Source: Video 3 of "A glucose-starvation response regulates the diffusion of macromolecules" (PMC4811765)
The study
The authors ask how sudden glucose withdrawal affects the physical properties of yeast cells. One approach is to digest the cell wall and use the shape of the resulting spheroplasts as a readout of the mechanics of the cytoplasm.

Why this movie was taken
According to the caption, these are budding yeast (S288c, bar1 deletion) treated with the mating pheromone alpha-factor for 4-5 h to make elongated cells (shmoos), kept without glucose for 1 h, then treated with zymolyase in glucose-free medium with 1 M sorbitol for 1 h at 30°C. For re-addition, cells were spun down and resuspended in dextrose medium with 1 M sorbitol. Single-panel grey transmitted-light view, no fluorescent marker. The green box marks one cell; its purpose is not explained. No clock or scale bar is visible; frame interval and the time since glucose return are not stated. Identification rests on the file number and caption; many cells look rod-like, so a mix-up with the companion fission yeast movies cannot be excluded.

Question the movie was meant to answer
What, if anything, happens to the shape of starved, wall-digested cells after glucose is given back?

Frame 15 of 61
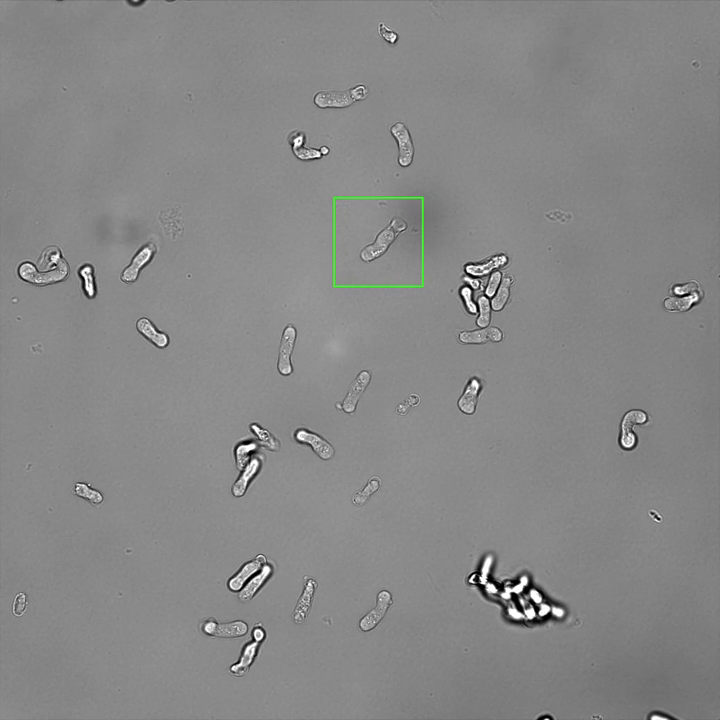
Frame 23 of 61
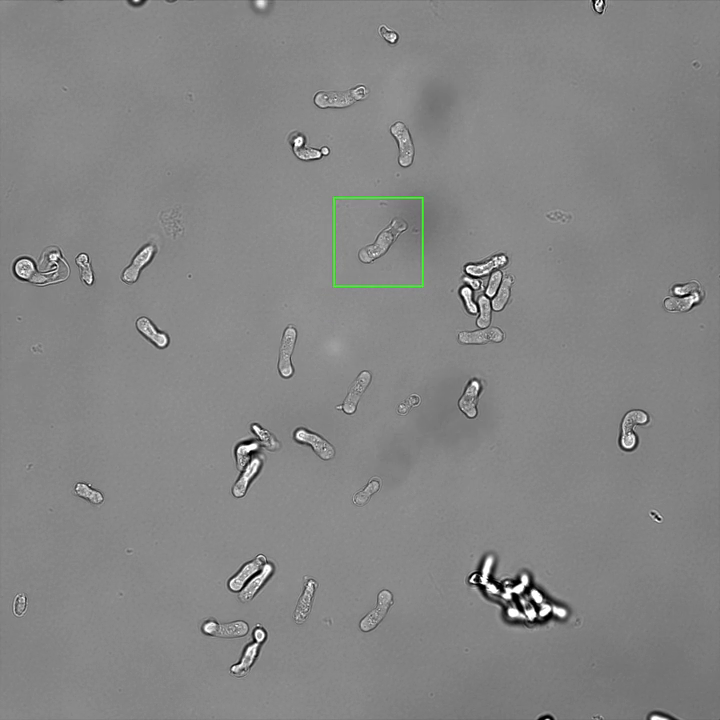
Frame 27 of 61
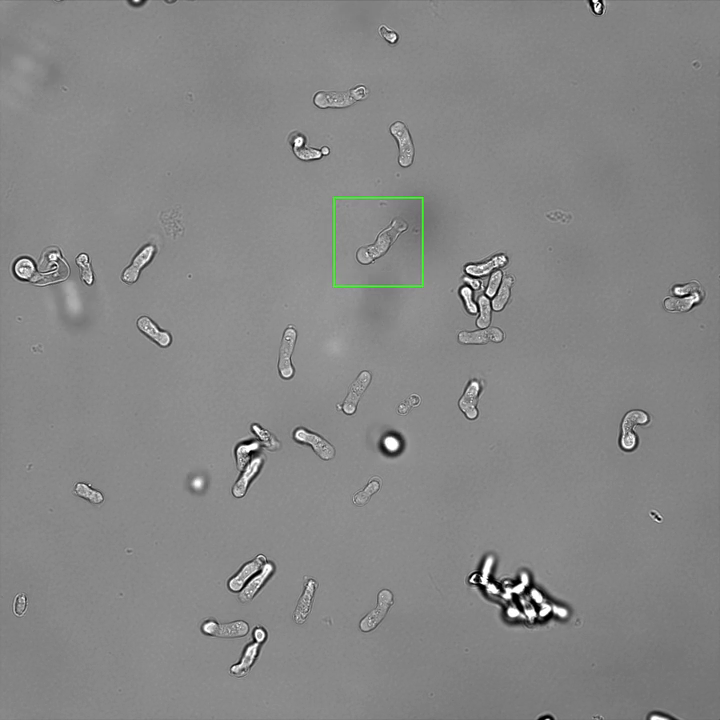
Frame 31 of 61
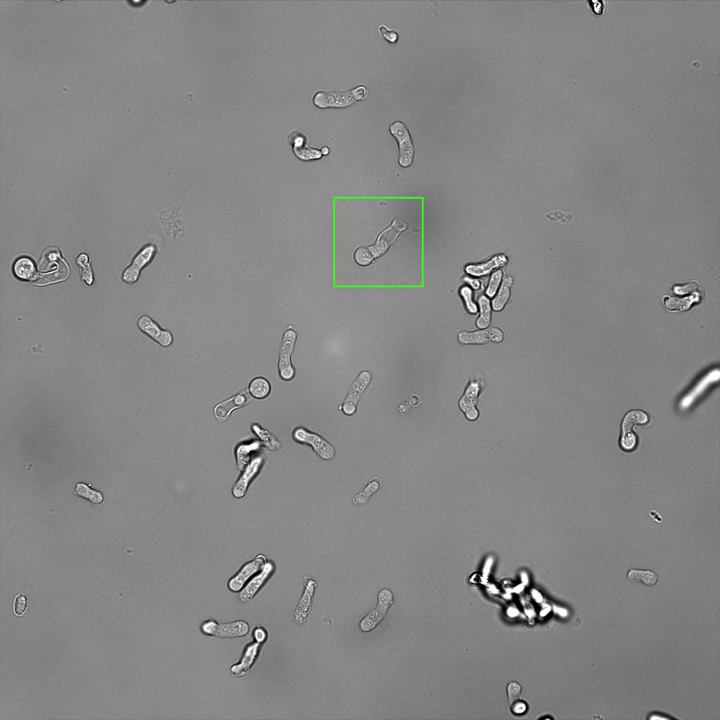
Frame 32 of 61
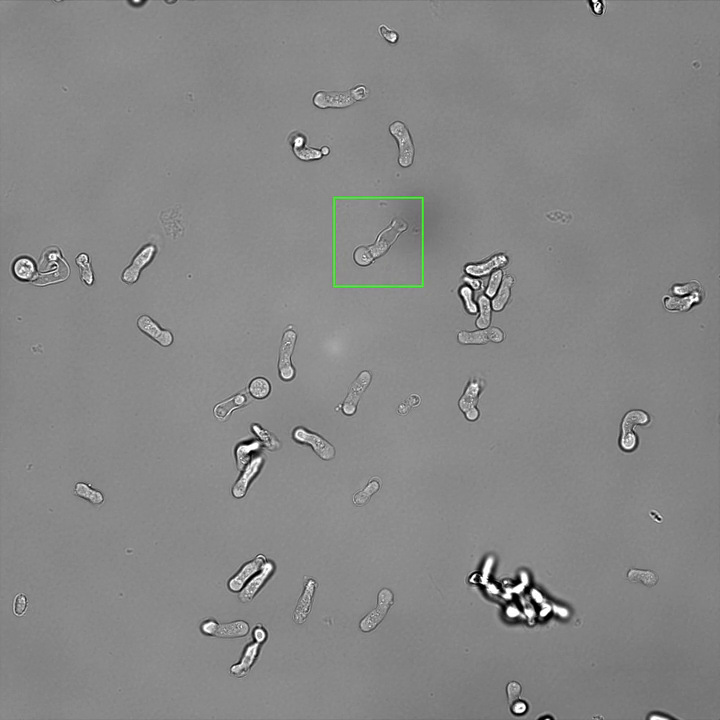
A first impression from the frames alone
Clear cytoplasm leads and granules enter the bulb many frames later. Seen: new bulbs look smooth and granule-free, while granules stay behind the neck. Granules appear in the boxed bulb by about frame 36 and in the cell below the cluster by about frame 44, and still lag in the capped cell at the end. Inference: recovery after starvation may be size dependent, with cytosol flowing before larger bodies or through a still jammed granular network. A vacuole at the front, or sieving by a narrow wall gap, would look the same.

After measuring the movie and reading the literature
Clear bulge first, granules later: not starvation specific
When wall-digested yeast fed again after starvation bulge out of their old wall, the bulge is clear before granules enter it, but never-starved cells in the companion movie show the same order, usually over fewer frames, so the order alone is not a sign of recovery from starvation.

Not testable here: what fills the clear front, what the granules are, and how wide the necks were. One comparison went partly against the ordinary reading: re-fed cells take more frames for granules to enter.

Starved, wall-digested shmoos given glucose bulge out of the old wall and round up. The reader saw the bulge start clear, with granules later, and suggested size-dependent recovery from starvation.

The clear stage is present in 3 of 3 named cells. Below the cluster, the bulb appears at about frame 22, looks smooth to 36 and is granular at 40-44, as reported. In the boxed cell a clear cap with a sharp border is seen at frames 15-26 and granules are inside by 28-30, earlier than reported; the texture measure does not resolve this stage. In the capped cell, bodies near the front at frames 1-18 give way to a clear cap at about 20; texture recovers at 41-52 and drops again by 57-61. In 2 of 3 cells, then, the front was not empty at the start.

The key test was the never-starved movie: 6 of 6 zoomed cells with a visible onset start smooth, and 5 of 6 later show structure. Two of the six are dim and in focus: one has an empty bleb at 50-51 and granules at 52-54, and its neighbour's new bleb is clear at 44 and granular by 46. The bright small bulbs in two others are 30-57% saturated early and are weak evidence. One fission yeast cell shows a clear bleb for 1-3 frames.

So the order does not need starvation. Its timing may still differ: about 10 to over 40 frames in re-fed cells, mostly 2-6 and at most about 16 in never-starved ones. Bulb radius at entry overlaps in 1 of 3 re-fed cells and is larger in 2 of 3. Slower bulb growth, neck width and unknown frame interval prevent a fair comparison.

The best reading is ordinary emergence through a wall gap, with cytosol or a vacuole in front. A vacuole is a serious candidate in two cells, since the border is sharp and the paper measures larger vacuoles after starvation. The cause is inferred, not shown.

The source text read reports shape only, and Fig 6C shows smooth and granular bulbs without comment. PMC6857596 describes growing fission yeast squeezing through a small opening, the nearest result opened. What is left as new is a small descriptive detail.

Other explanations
(a) Vacuole at the front, a form of the best explanation rather than separate from it: about 40% in the boxed and capped cells, lower below the cluster. For: sharp border, bodies displaced before the cap appears; vacuole/cell volume rises from 0.25 to 0.40 on starvation (measured in ordinary, not shmooed, cells). Against: no vacuole remains visible once granules fill the bulb, though overlap could hide it. Not testable without a marker.
(b) Recovery-specific, still-jammed granular network (the reader's inference): about 10%. For: longer lags in 3 of 3 re-fed cells and larger bulbs at entry in 2 of 3. Against: same order in 6 of 6 never-starved cells; bodies appear to change position while the cap forms (by eye, not tracked).
(c) Optics alone (lens effect, focus): about 15%. For: small bright control bulbs. Against: main bulbs hardly saturated, with sharp granules beside the clear zone; two dim in-focus controls also start clear.
(d) Few granules and a small volume: may contribute, not separable here.

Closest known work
Nearest opened: PMC6857596 (passages). Growing fission yeast squeeze through a small wall opening with massive deformation and round up; solidified starved cells slip out as cylinders after a further 2-4 min. Same: emergence through a wall gap, dependent on cytoplasm state. Left as new: only the description that clear contents precede granules, in passages read no such order is given.
PMC4850707 (passages): organelle and tracer mobility reduced on energy depletion, stiffer acidified spheroplasts; no emergence order in passages read.
PMC4811765 (source, passages): shape only.
Abstracts only: PMC3892166 (turgor-driven protrusions in wall-defective fission yeast); PMC13008352 and PMC11436441 (poroelastic cytoplasm). Clear early blebs in animal cells are established knowledge, not checked here.

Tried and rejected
Automatic clear-zone length from kymographs: rim halo swamps the threshold. Bulb/body texture ratio: body region leaves the shrinking cell and crosses the wall. Texture as the sole criterion: fails to show the clear stage in the boxed cell. First crops clipped the targets, and a check showed no usable onset. 'The order is absent without starvation' was tested and rejected. An arriving granular cell was first taken as a counter-example and withdrawn because its onset was not filmed. Literature searches found no direct report; titles and abstracts only.

